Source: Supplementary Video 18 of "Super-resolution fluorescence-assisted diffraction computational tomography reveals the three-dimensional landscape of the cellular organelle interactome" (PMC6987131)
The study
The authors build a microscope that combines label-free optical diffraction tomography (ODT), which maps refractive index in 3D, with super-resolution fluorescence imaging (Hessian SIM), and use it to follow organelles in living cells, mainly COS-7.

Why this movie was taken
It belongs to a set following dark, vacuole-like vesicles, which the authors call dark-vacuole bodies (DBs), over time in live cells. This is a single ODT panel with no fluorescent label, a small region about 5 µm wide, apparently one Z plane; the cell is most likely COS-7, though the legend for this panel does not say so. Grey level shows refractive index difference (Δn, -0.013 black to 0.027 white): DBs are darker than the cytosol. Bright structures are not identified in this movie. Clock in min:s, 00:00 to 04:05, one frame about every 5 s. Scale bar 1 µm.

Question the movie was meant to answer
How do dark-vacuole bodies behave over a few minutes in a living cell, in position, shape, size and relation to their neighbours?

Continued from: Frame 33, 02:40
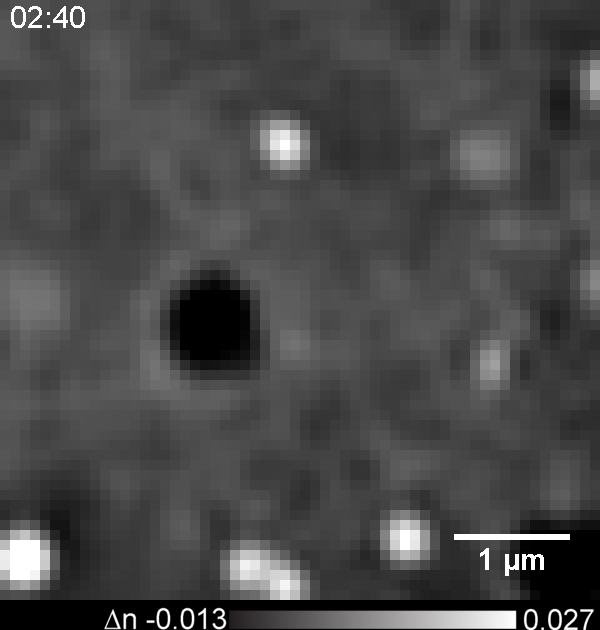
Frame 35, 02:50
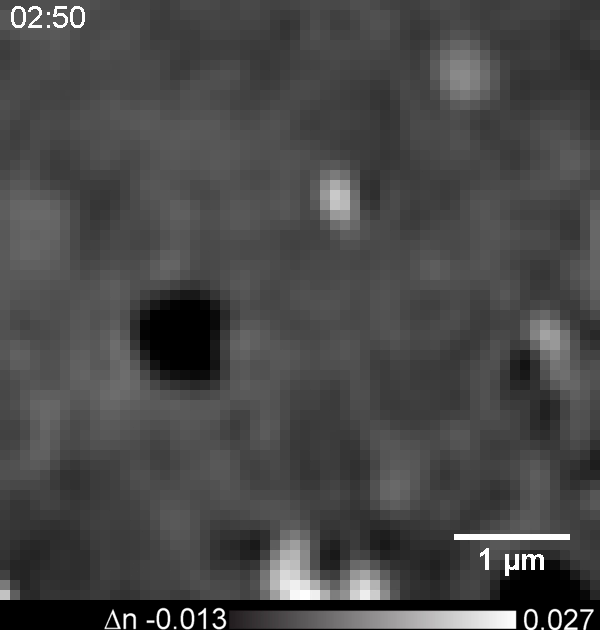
The product of the apparent fusion stays one vesicle, so relaxation after true fusion keeps gaining support: 20 s after the lumens joined, no second body has reappeared and the diameter remains about 0.8 µm. The taper is gone by 02:45, when the outline is almost circular, as membrane tension would produce. By 02:50 one side looks flatter again, so the vesicle remains soft. It moves about 0.25 µm by 02:45, then less than 0.1 µm.

Its dense neighbour follows a similar rhythm, about 0.65 µm then 0.1 µm, but its main step runs at nearly a right angle to the vesicle's, while a fainter body moves about 0.85 µm another way. Local flow or separate motor transport fits this better than drift.

The third vesicle shifts about 0.45 µm along the edge, then retreats roughly 0.4 µm outward. Beside that edge, the dense pair stays joined, and a single body nears it, from about 1.25 to 0.6 µm. Their margins almost meet by 02:50, so contact is possible but unproven.

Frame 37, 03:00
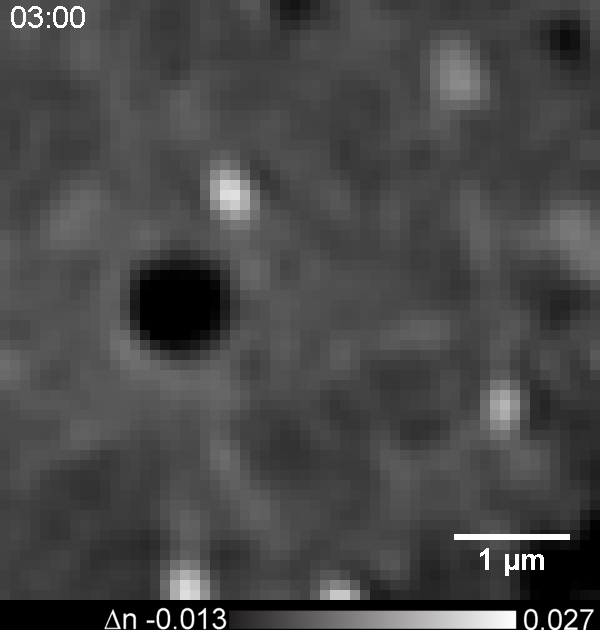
The product of the apparent fusion remains a single vesicle 30 s after the lumens joined, making simple docking or chance overlap steadily less likely. Its flattened side disappears, and by 03:00 it is almost circular and still about 0.8 to 0.85 µm across, consistent with membrane tension restoring a sphere without clear swelling. It shifts about 0.1 µm, then 0.3 µm.

A dense neighbour runs toward it, about 0.6 then 0.45 µm, narrowing their centre-to-centre distance from 1.8 to 1.1 µm. About 0.4 µm of cytoplasm still separates them. Another dense body moves 0.6 µm in a different direction while a fainter one barely moves, so local flow or motors still fit better than drift.

A small dark body, about 0.35 µm across, enters by 02:55 and moves farther in by 03:00, so it is probably another vesicle; a second small dark spot shows at a separate edge by 03:00. The crowded dense bodies are about 1.3 µm apart by 03:00; if they are the same ones, their contact was temporary, but exchange through the edge or plane is possible.

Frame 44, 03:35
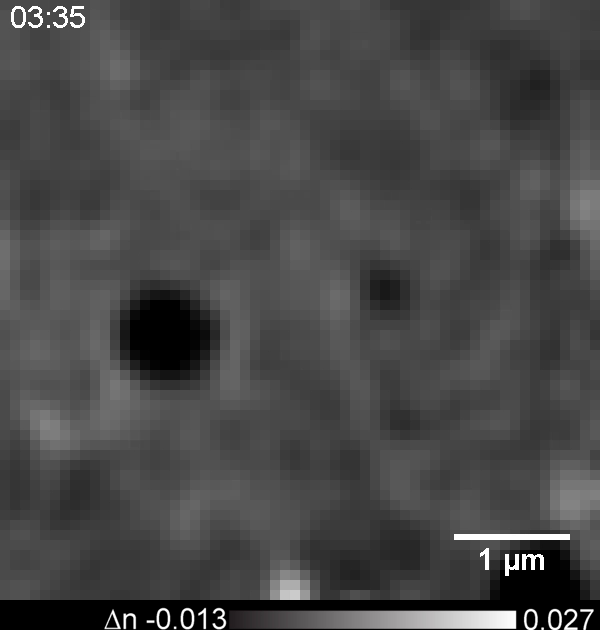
The product of the apparent fusion settles into a quiet phase. It is still single 65 s after the lumens joined and about 0.8 µm across, so a lasting merger is now much likelier than docking or overlap. It moves only about 0.3 µm net over 35 s, suggesting confinement by tethers or crowding. Its outline turns angular around 03:25, then rounds up, so it remains soft without clear swelling.

A dense body comes within about 0.9 µm of its centre at 03:05, stays close at 03:10, then is gone by 03:20. Brief contact is possible, but no lasting attachment forms.

The small vesicle noted at 03:00 disappears by 03:10; a second, also about 0.35 µm across, enters separately. If it is one vesicle throughout, it wanders, reverses, then runs about 1 µm between 03:30 and 03:35, fitting intermittent motor transport or local flow. Its lumen looks fainter as it goes, probably from a depth shift. It never comes within about 1.9 µm of the fused vesicle, centre to centre, so no new fusion occurs. The third vesicle remains at the edge.

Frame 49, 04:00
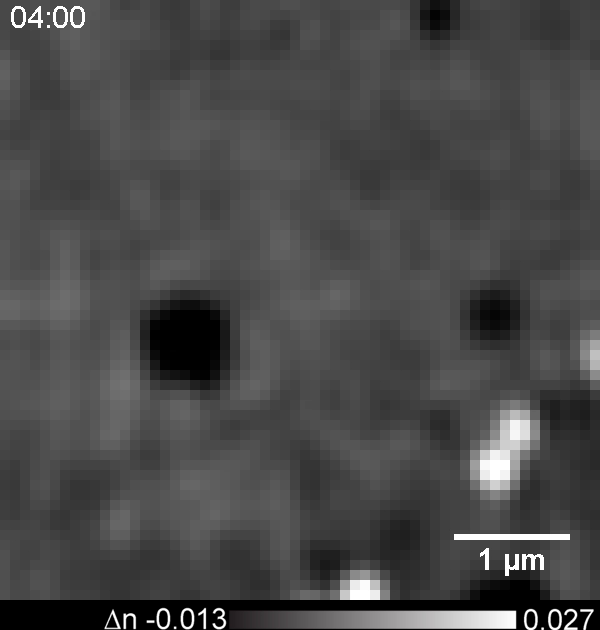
The fused vesicle stays in its quiet phase while smaller vesicles and dense bodies move around it. It is still single 90 s after the lumens joined, so lasting fusion remains the best reading. Its steps are 0.3 µm or less, with only about 0.2 µm net movement. A small bulge at 03:45 is gone by 03:50; it is then slightly angular, about 0.75 to 0.8 µm across, without a clear change in volume.

The small vesicle moves away from it, their separation widening from about 1.9 to 2.6 µm, so no further fusion is developing. Its lumen fades at 03:45 to 03:50, making its path uncertain, then is dark again by 04:00, probably as it returns to the plane. Another small dark vesicle, about 0.3 µm, is clear at the far edge from 03:55.

Two dense bodies brighten together and turn while staying about 0.4 µm apart. Paired movement suggests contact, although one constricted organelle is possible. The third vesicle retreats mostly out of the region.

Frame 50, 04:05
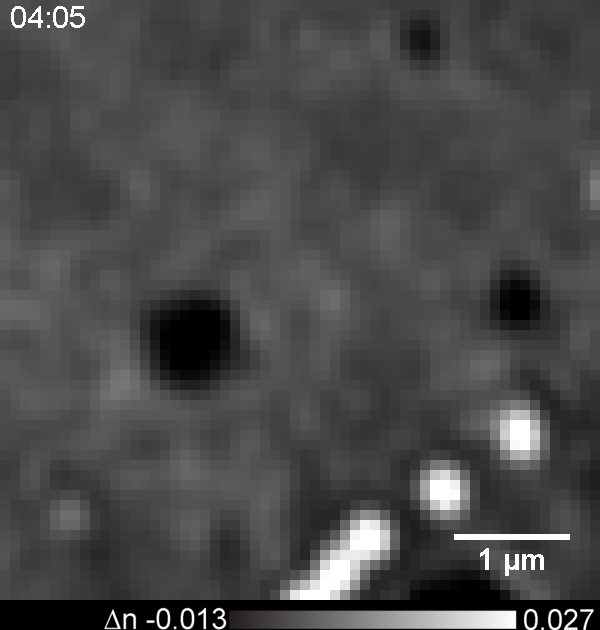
The dense pair comes apart, so its paired movement reflected two bodies in contact rather than one constricted organelle, unless that organelle has just divided. Their spacing doubles from about 0.4 to 0.8 µm because one moves roughly 0.45 µm while the other barely shifts, which fits local transport acting on one partner. Beside them, an elongated dense profile more than 0.8 µm long extends in from the edge, either a rod-shaped organelle or a chain of touching bodies.

The fused dark-vacuole body shifts less than 0.1 µm and is still single 95 s after the lumens joined, near 0.75 to 0.8 µm across, with slight angularity. The two small vesicles each move about 0.2 µm in different directions; the nearer ends about 2.85 µm from the fused one. The third vesicle slides along the edge, mostly out of view.

The movie thus ends with wandering, reversible deformation and probable merging of dark-vacuole bodies, but no clear swelling or lasting attachment to dense neighbours.

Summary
The dark-vacuole bodies behave as soft vesicles filled with dilute fluid. They wander through mobile cytoplasm, deform, and probably merge with one another. Two neighbours probably fused by 00:10, and a second pair by 00:40. The two products then moved unevenly, with stalls, reversals and one step of nearly 1 µm (01:50 to 01:55). Other bodies often moved in different directions and the cytoplasmic texture did not follow the large steps, so motors or local flow are more likely than whole-cell drift. A third vesicle, about 0.8 µm across, probably showed first as a dark strip at the edge at 01:35, entered by 02:00 and then moved back and forth at the edges. From 02:15 to 02:25 the two earlier bodies closed from 1.5 to 0.8 µm. They formed one elongated profile at 02:30, which was nearly round by 02:40. That body was still single at 04:05 and had become fairly quiet. Dense bodies came together and separated repeatedly without lasting attachment to the vesicles. In other cells, SNAREs and tethers drive such fusion (PMC4860415) and membrane tension rounds the product; no molecule is shown here.

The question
The movie answers partly. Position is answered best: the bodies move intermittently and reverse, and the large product becomes locally confined after 03:00. Shape changes reversibly, as at 02:00 to 02:05, when the third vesicle loses its taper and rounds up. Size increases mainly through apparent mergers. Between them, changes stay below one image element: both earlier bodies look about 0.05 µm wider after 02:00, and the final one narrows slightly from 03:00 to 04:05, which could be water flux or a depth shift. The best evidence for merging is 02:20 to 02:40, followed by one persistent body to 04:05; the merger at 00:05 to 00:10 and the one by 00:40 are less secure. Neighbouring dense bodies make at most brief contacts (01:55, 02:20, 03:10). A single plane with few pixels per vesicle, and some bodies leaving view, cannot prove membrane continuity, contact or volume conservation.

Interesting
1. Apparent mergers involve only dark-vacuole bodies, while dense bodies meet and usually part. This could reflect fusion between compartments of matching identity. Confidence is low to moderate, because there are few events and no labels. Test with Rab5, Rab7, LAMP1 and lipid-droplet markers, a content-mixing assay, and depletion of endosomal SNAREs or tethers.

2. The last merger takes about 5 to 10 s to round up, and the product is slightly larger than simple pooling predicts. Bodies of about 0.5 and 0.6 µm would pool their volume into a sphere of about 0.7 µm but their membrane into one of about 0.8 µm; the product is 0.76 to 0.82 µm, nearer the second. It may therefore keep most of its membrane and take up water, while the recurring slight angularity would suggest some slack or outside forces. Confidence is low, because the difference is about one image element and the bodies may sit at different depths. In macrophages, ion and water flux do resize macropinosomes (PMC9203271). Test with a membrane dye, faster 3D imaging and osmotic shifts.

3. The final product moves little (about 0.3 µm net, 03:00 to 03:35) while a smaller vesicle may run 1 µm. Larger size may increase drag and crowding, or fusion may change motors or tethers. In other cells, swelling lysosomes slowed their diffusion in proportion to size but left active transport unchanged (PMC3908945), so size alone need not stop motor-driven runs. Confidence is moderate for the slowdown and low for its cause, since the large body also paused before the last merger. Test by tracking many vesicles by size, with microtubules labelled and then depolymerised.

